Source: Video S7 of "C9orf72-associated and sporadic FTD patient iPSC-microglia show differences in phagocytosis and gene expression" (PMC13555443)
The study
The authors make microglia (iMG) from induced pluripotent stem cells of healthy donors and of behavioural variant frontotemporal dementia patients, either sporadic or carrying the C9orf72 repeat expansion, and compare their pathology, function and gene expression.

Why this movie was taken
It is one of 16 phagocytosis assay movies, covering different donor lines with or without 24 h of serum starvation beforehand. If it is Video S7, the cells are line Ftd_1 (sporadic patient, no repeat expansion) without prior starvation; the frames do not name line or treatment. Cells were given zymosan particles carrying a pH-sensitive dye (red/orange, brighter in acidic surroundings) in serum-free medium. Grey is brightfield. Single panel, IncuCyte S3, 20x objective, one image every 30 min; printed clock runs from 0 h to 7 h. Scale bar 200 µm; field 0.53 x 0.40 mm.

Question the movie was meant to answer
Do these cells take up the particles, how does the red signal behave over time, and does cell shape change?

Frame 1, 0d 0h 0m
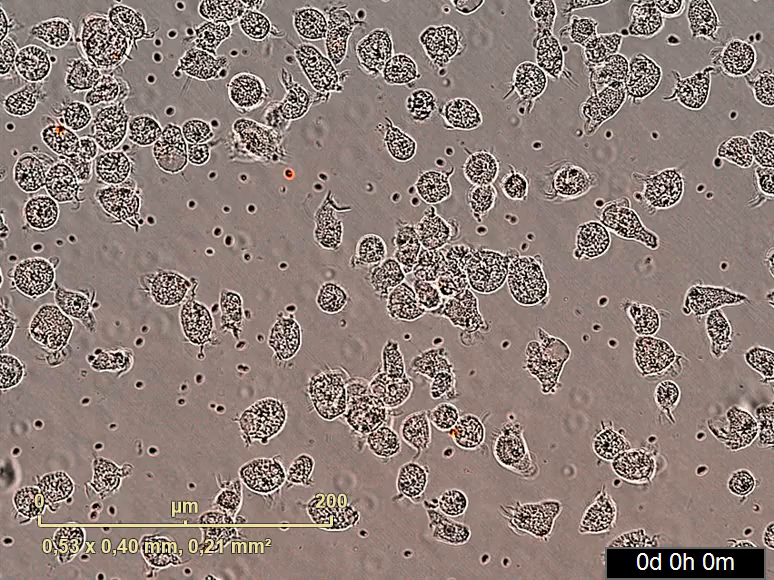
These are human iPSC-derived microglia, the brain's resident phagocytes, offered zymosan, the glucan-rich wall of yeast. In macrophages and microglia generally, Dectin-1, with help from TLR2 and complement receptor 3, binds such particles. Actin then pushes membrane around them, and the sealed phagosome fuses with endosomes and lysosomes while V-ATPase pumps in protons. The dye brightens with that acidification, so it reports delivery into an acid compartment, a later step than binding or engulfment. Serum-free medium supplies little fresh opsonin, so the cells probably rely mostly on direct recognition.

At time zero the microglia have barely begun to acidify prey. The small dark bodies strewn between cells, about 4–5 µm across, are probably zymosan still outside and nearly dark, and a few touch cell edges. Only a handful of cells, mostly in clusters, carry dye signal, perhaps from particles taken up before the first image. One bright spot lies away from any cell, so signal alone does not prove uptake.

Most cells are compact and rounded, roughly 20–30 µm across and densely granular, with short spikes and thin ruffles; a few have a single tail. This resembles an amoeboid, surface-probing state rather than a ramified one, though recent plating or medium change could also explain the rounding. At least two cells already hold a smooth compartment roughly 15 µm across without dye tint, so large vacuoles exist before most cells have acidified any prey. Macrophages can form such vacuoles by drinking fluid [PMC9630563], but their identity here is a guess.

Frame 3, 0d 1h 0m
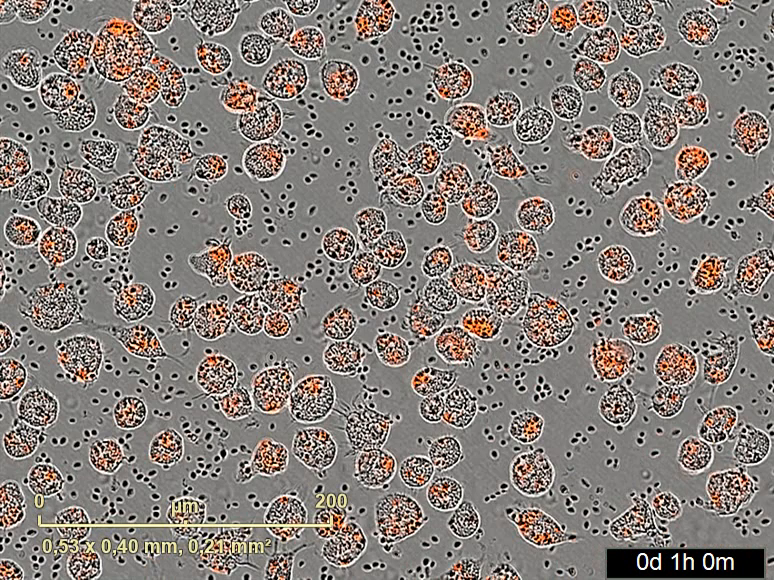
The microglia have moved from contact to widespread phagosome acidification. By 30 minutes many cells hold one or more bright dye spots, and by 1 hour most do, with more spots per cell. Phagosomes in macrophages usually acidify within minutes to tens of minutes, so this pace fits V-ATPase acidifying newly sealed compartments. Nearly all the zymosan between cells stays dark, which argues that the signal comes from acid compartments inside cells. Some cells are packed while others show little signal, probably reflecting unequal encounters or readiness to engulf.

Zymosan reached the cells largely by sinking: free particles became far more numerous by 30 minutes, so the low starting signal partly reflects scarce prey.

The microglia also rounded up, with fewer tails and ruffles, although some spikes remain. Membrane and actin may be diverted to engulfment, but weakened adhesion could do the same. Cells changed places and more entered the field, too quickly for division, suggesting loose attachment and drift or settling.

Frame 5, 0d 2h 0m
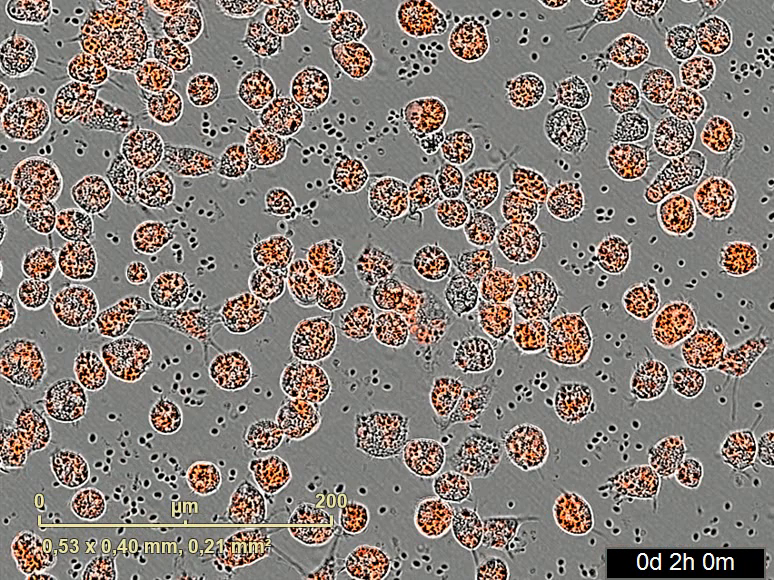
The microglia are now clearing their surroundings and filling with acidified prey. Nearly every cell carries dye signal by 2 hours, and it has spread from scattered spots at 1 hour to much of the cell body in many. Free zymosan thins out over the same hour, most clearly by 2 hours, which supports real uptake, although drifting particles could contribute. The brightening probably combines new phagosomes with falling pH in older ones as they fuse with lysosomes; the dye cannot separate the two.

A few densely granular cells stay almost dark beside loaded neighbours. Because they share the same surroundings, scarce prey alone is a poor explanation; slower engulfment or acidification is likelier.

Most cells remain round and spiky, but several have stretched out, some with long thin processes, so rounding is not a uniform endpoint. One cell in the central cluster looks flattened and hazy with diffuse signal from 1.5 hours, perhaps damaged and leaking contents, or simply out of focus.

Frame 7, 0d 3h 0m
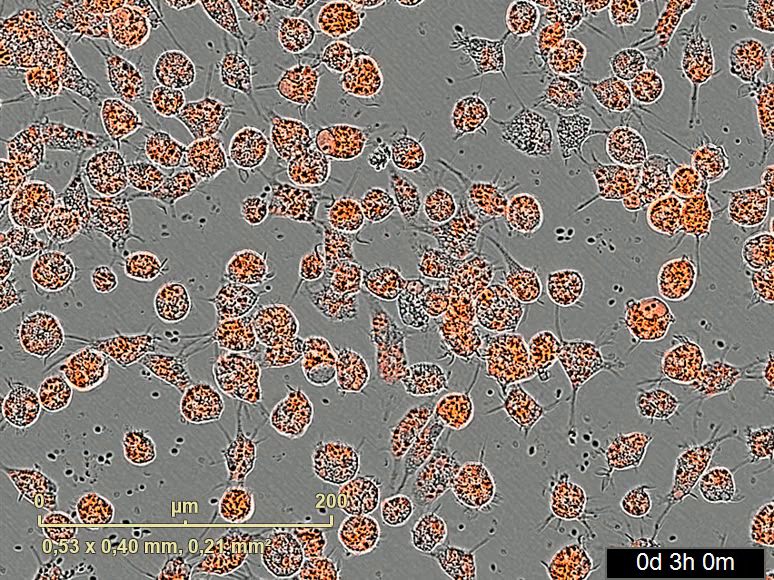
The microglia have cleared most of their prey, and many now spread out and extend processes again. Free zymosan falls to about a third of its 30-minute density by 2.5 hours and to about a quarter by 3. A four-particle cluster keeps its pattern in a gap between cells, which suggests that much of the rest was eaten rather than washed away. Dye signal per cell climbs by roughly a third by 2.5 hours, then stops rising although some particles remain. Scarce prey may therefore not be the only limit: earlier phagosomes may be fully acidified, and some cells may be near capacity.

The rounding was thus partly transient: by 3 hours many cells are angular or tailed, with long thin processes. Finished engulfment may free actin and membrane for protrusion, though improving adhesion would look similar. Two nearly dark cells also spread, so a heavy acidified load is not required.

One heavily loaded cell shows a smooth compartment holding dark bodies, clear from 2.5 hours and tinted as strongly as the cell's bright spots. Such compartments were present without tint at 0 hours, and the one in a lightly loaded cell is still barely tinted. Vacuoles thus precede the meal, and their tint goes with load. They may receive acidified cargo, although glow from phagosomes above or below could contribute. The hazy central cell probably persists, elongated with discrete dye spots, which favours thin spreading over leakage.

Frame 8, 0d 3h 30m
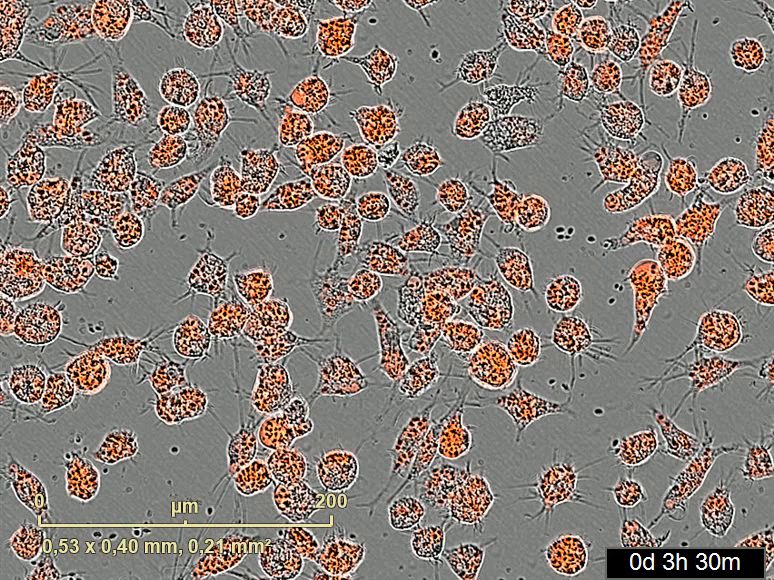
The microglia have moved from bulk eating to local foraging and are reshaping around a nearly full load. Dye signal per cell changes little, as expected when prey is scarce and most phagosomes are already acidic. Several particles in a loose group near cells are gone and a pair now touches a cell, whereas a four-particle cluster in an open gap stays put. Reach now probably limits uptake, though some loose particles may have drifted.

Shape change runs both ways: one angular loaded cell draws out into a star, while its tailed neighbour apparently rounds up, keeping a tail and spikes. This looks like ongoing actin remodelling and changing adhesion rather than steady ramification. The cell with the tinted compartment becomes teardrop-shaped, its compartment at the blunt end and still strongly tinted, so the vacuole does not prevent polarisation. A less loaded, elongated cell keeps a smooth compartment at one end with only faint tint, again as if tint follows the load of the cell. The two nearly dark cells change shape but remain poorly loaded.

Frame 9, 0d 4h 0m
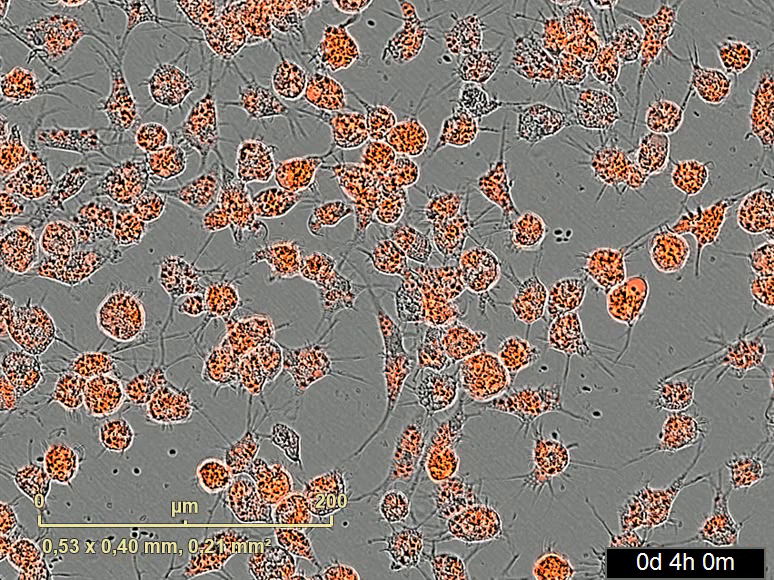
The microglia have stopped gaining much load and are putting out long processes instead. Dye signal per cell is close to its 3.5-hour level, so most prey is probably already in acid compartments, and the nearly dark cells remain poorly loaded. The four-particle cluster in its open gap is still untouched, but a pair elsewhere is gone now that a large round cell occupies that gap, perhaps eaten, perhaps displaced or hidden.

Thin processes now cross between neighbouring groups, some forked. Protrusion would explain them, but so would retraction fibres left by shifting cells, since several bodies moved a cell diameter or more. The elongated central cell spans over 100 µm with a long tail and discrete dye spots, further evidence that it is adherent rather than leaking.

Meanwhile, the teardrop cell pulls its body round, leaving a thin tail; its dye-tinted compartment persists, so its polarity was transient. Shape remains dynamic although load has levelled off.

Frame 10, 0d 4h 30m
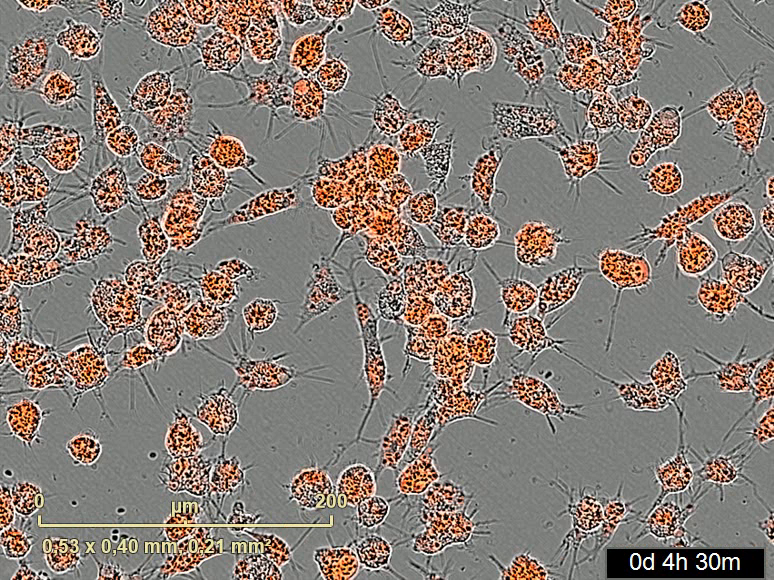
The microglia are picking off leftover prey while their bodies keep shifting and regrouping. The four-particle cluster that sat untouched in its gap is no longer visible: the loaded round cell beside it now occupies roughly that spot and looks somewhat broader. It probably reached and engulfed the zymosan, although particles lying beneath it would look the same. Its dye does not jump clearly, so the frame cannot confirm acidification of that meal.

Across the field, dye load stays near its plateau, and a few flattened, angular cells remain almost dark, so the gap in uptake or acidification has not closed.

The cell with the dye-tinted compartment moves its body away while its tail straightens to about 50 µm, as expected of an anchored retraction fibre. Elsewhere, bodies pack into tighter groups and some bridging processes vanish, which suggests that many were temporary attachments rather than stable ramification.

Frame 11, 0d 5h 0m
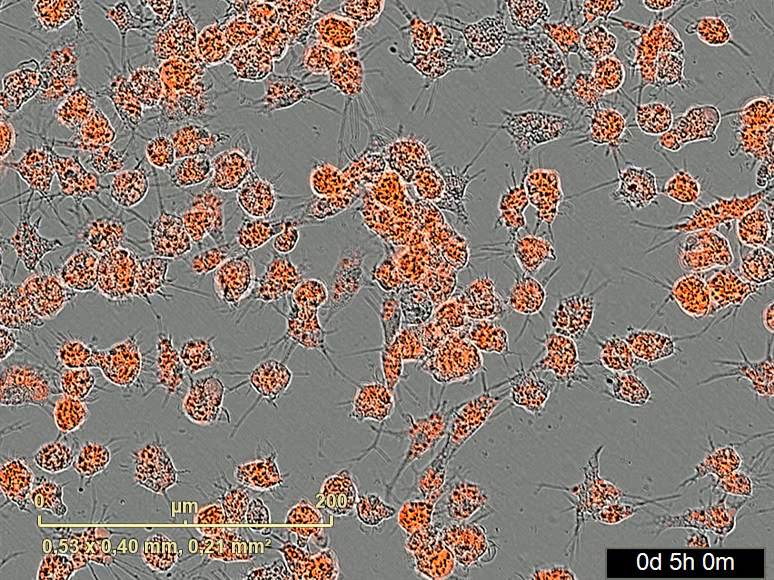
The microglia remain loaded and motile, with cell–cell contact now changing more than prey handling. The two central groups close the gap between them and form one continuous mass. Adhesion between neighbours and crawling toward each other could draw them in, though passive drift on a weak substrate could also do it. Dye load per cell stays near its plateau and free particles are few, so uptake has little left to add.

Just above the mass, a loaded cell is now joined to it by a bundle of thin, nearly parallel fibres about 40 µm long. They look like retraction fibres or membrane tethers stretched as bodies shift, rather than branching processes.

Shapes stay mixed: some cells are star-shaped or drawn out with long tails beside round ones. The angular, nearly dark cell keeps its place and stays poorly loaded, and another dark cell beside the mass remains spread, so proximity to heavily loaded neighbours does not fill them.

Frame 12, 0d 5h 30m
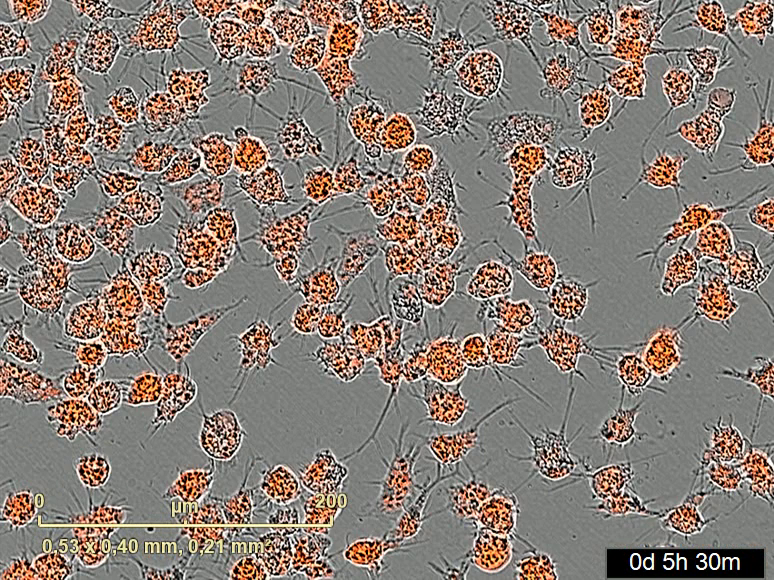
The microglia rearrange their contacts faster than they change their load: dye signal per cell stays near its plateau, while rounded, loaded cells shift by a cell diameter or more. The continuous central mass loosens into an upper column and a lower row, and cells on the other side of the gap pack tightly together, so those contacts are reversible. The parallel fibre bundle is largely gone or hidden behind newly arrived cells, as expected of temporary tethers.

Spread cells behave differently from one another. The long central cell probably draws its body, about 60 µm long at 5 hours, into the lower row, leaving its forked tail stretched behind, as expected when contraction overcomes some attachments but not all. A thin, hazy cell next to it and the angular, nearly dark one stay almost in place, the latter broadening into a thin sheet as a loaded cell presses against it. Strong adhesion probably anchors them, while rounded cells crawl or drift on weaker attachments. The nearly dark cell still gains no obvious load.

A pale compartment that one lightly loaded cell has carried for hours now bulges from its end, about 16–18 µm across and faintly tinted. A large membrane bleb is therefore as plausible as an internal vacuole, but its long life favours a vacuole.

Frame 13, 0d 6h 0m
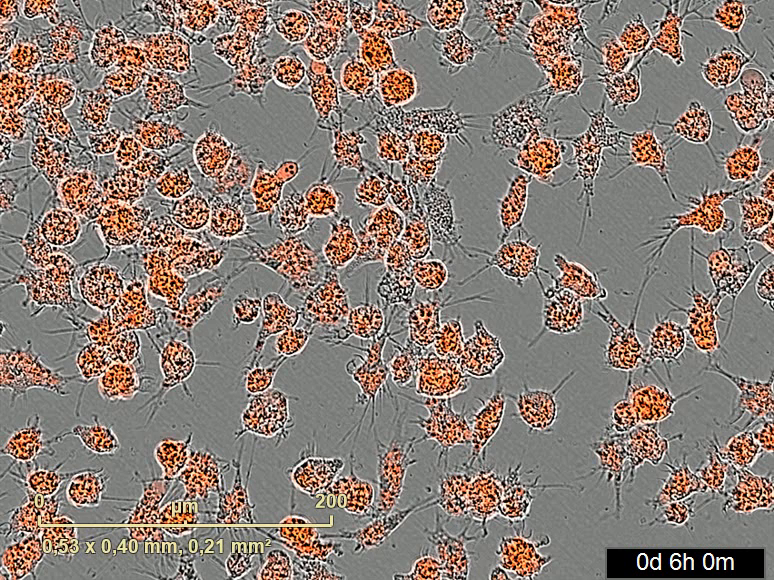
The microglia hold their load, with dye signal per cell still near its plateau, while some change how their smooth, dye-tinted compartments sit in the cell. A loaded cell pushes out a knob about 11 µm wide and 18 µm long, evenly and strongly tinted and holding a few dark bodies close to zymosan in size. Another loaded cell carries a smooth, strongly tinted globe at one end; the earlier bulging cell, less loaded, keeps its own, only faintly tinted. Even tint around discrete bodies suggests dye dissolved in acid fluid, perhaps freed as zymosan is digested, or delivered into a vacuole by fusion. A membrane bleb filled with dye-containing cytosol remains possible, although neutral cytosol should keep the dye dim.

Poorly loaded cells keep spreading: one that was rounded with a tail stretches into a star, retaining what appears to be the same tail. The hazy, nearly dark flat cell farther out stays put, while the loaded, tailed cell at its edge now appears as two separate cells. Elsewhere rounded cells again regroup, consistent with weaker anchorage.

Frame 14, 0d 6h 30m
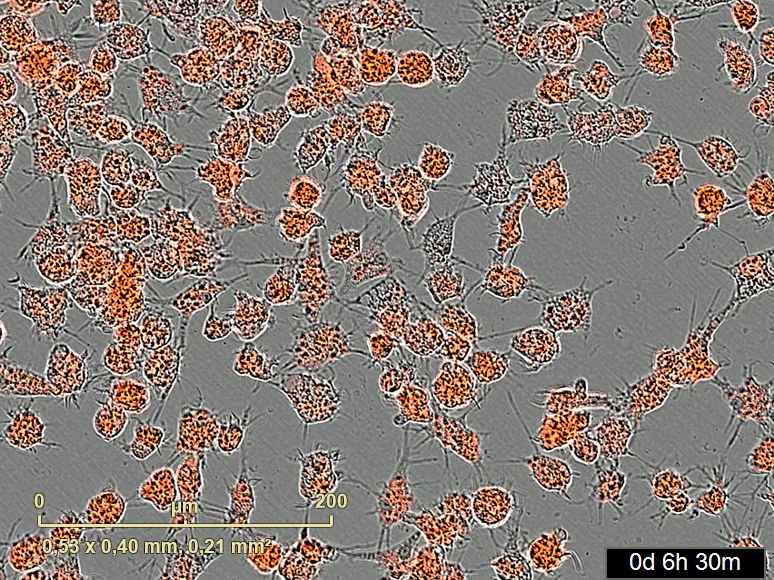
The microglia keep their acidified cargo near its plateau, and their tinted compartments also last, although they change shape. The knob no longer projects from its cell. A loaded cell about 35 µm to one side now holds a smooth, tinted area with similar dark bodies inside its outline; it is probably the same cell, having moved and drawn the knob back in, because two compact cells now lie near the old spot and neither shows it. The smooth globe on another loaded cell is still there, drawn out along the cell's edge. Persistence with changing shape fits a deformable vacuole better than a blister of cytosol that would simply collapse, but one interval cannot settle it.

Flat cells prove anchored but not fixed. One spread, loaded cell probably swings its body into a column about 65 µm long with a new process at one end, while its earlier sideways process stays near its old place, as if still attached. Conversely, a loaded, star-shaped cell rounds up, leaving a forked tail, perhaps as contractility overcomes adhesion. Nearly dark flat cells persist without obvious filling, even though rounded, loaded cells have regrouped around them again.

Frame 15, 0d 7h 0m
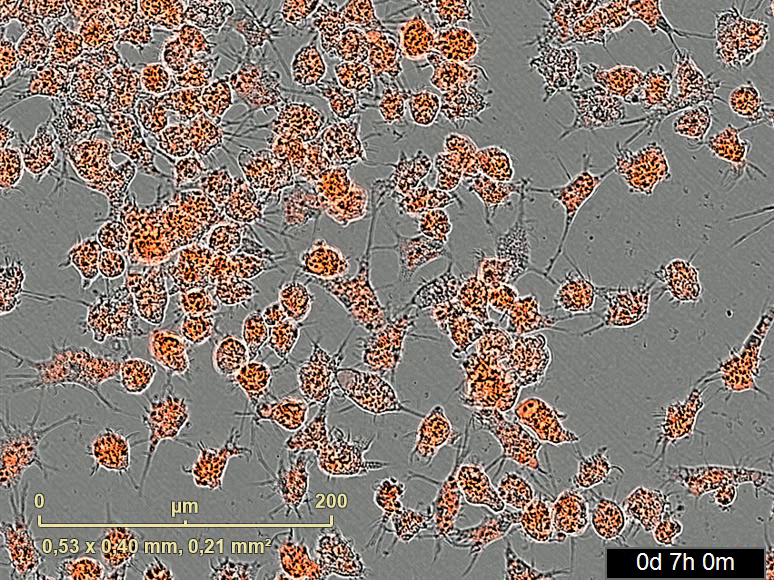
The microglia end the movie still loaded, with dye signal per cell near its plateau and little free zymosan left, so acidified cargo shows no obvious loss. Flat, anchored cells far apart all appear displaced 35–45 µm in the same direction, including hazy, nearly dark cells and the cell with a pale compartment. That is best read as a shifted field, not collective migration.

Relative to those flat cells, rounded cells still regroup, while a narrow loaded cell probably becomes a three-armed star, with one arm about 50 µm long. Local protrusion, or a body pulling between fixed adhesions, could produce this. Spreading therefore remains compatible with a full load.

The pale compartment persists at its cell's end. Another loaded cell carries an evenly tinted region with a few dark bodies, so such compartments recur, whether swollen phagolysosomes or blebs. Several flat cells remain poorly loaded at 7 hours, which supports lasting differences in uptake or acidification.

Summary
Microglia recognise zymosan, probably through Dectin-1, wrap it with actin-driven membrane and acidify the sealed phagosome, where the pH-sensitive dye brightens. At 0 h the cells are mostly compact and only a handful carry signal. Free zymosan becomes five to six times denser by 30 min as it settles, and by 1 h most cells contain bright spots while particles outside stay dark. By 2 h nearly every cell is loaded. Dye load per cell reaches most of its final value by about 2.5 h and then stays near a plateau to 7 h with no obvious loss. Free zymosan is at about a third of its peak density at 2.5 h, a quarter at 3 h and nearly absent by 4.5–5 h. Signal thus levels off before prey runs out, so scarce prey probably limits uptake together with the cells' own capacity. Rounding during early uptake gives way, from 2–3 h, to a changing mixture of round, star-shaped and elongated cells with long thin processes. Rounded cells regroup repeatedly, whereas flat cells mostly stay more firmly anchored. More cells enter the field early, probably by settling or drift, so total field signal would overstate uptake per cell.

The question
The movie answers partly. Uptake is well supported: dye signal sits within cell bodies and spreads from a few cells at 0 h to most by 1 h and nearly all by 2 h, while free particles fall by about three-quarters from their peak by 3 h and almost vanish by 5 h. The signal rises fastest over the first 2.5 h, then levels off to 7 h; brief changes, such as the brighter and softer image at 5 h, are probably focus. Cell shape clearly changes, as the 0, 3, 4.5 and 7 h frames show, and two other movies of the set show the same order, loading first and processes later. Without a zymosan-free control it cannot be tied to phagocytosis rather than adhesion or serum-free medium. One movie cannot reveal effects of disease or starvation.

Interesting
1. Some flat, granular cells stay nearly dark beside loaded neighbours, at 3 h and still at 7 h. They may bind, engulf or acidify poorly, or be less mature or damaged. I am confident of the difference, not its cause; thin cells may also look dimmer. Combine a pH-insensitive particle label with Dectin-1, LysoTracker and viability staining.

2. Large smooth compartments are present without dye at 0 h. Later they are strongly tinted in heavily loaded cells, sometimes around dark bodies, but only faintly in a lightly loaded cell whose compartment lasts from 1 h to at least 6 h. Vacuoles that exist before the meal and receive acidified dye would explain this; out-of-focus glow, macropinosomes, swollen phagolysosomes or blebs remain possible. Their early presence and persistence are clear, their identity uncertain. Image LAMP1, a membrane dye and fluid-phase dextran in 3D, before and after zymosan, with and without PIKfyve inhibition.

3. Loaded cells switch between round and spread shapes, and long tails persist as bodies move. A full load therefore does not prevent spreading; many tails are probably retraction fibres. I am fairly confident of the switching, less so of the mechanism. Image actin and paxillin every minute, with zymosan-free and stronger-adhesion controls, and correct for field shifts, which reach almost 40 µm between images.

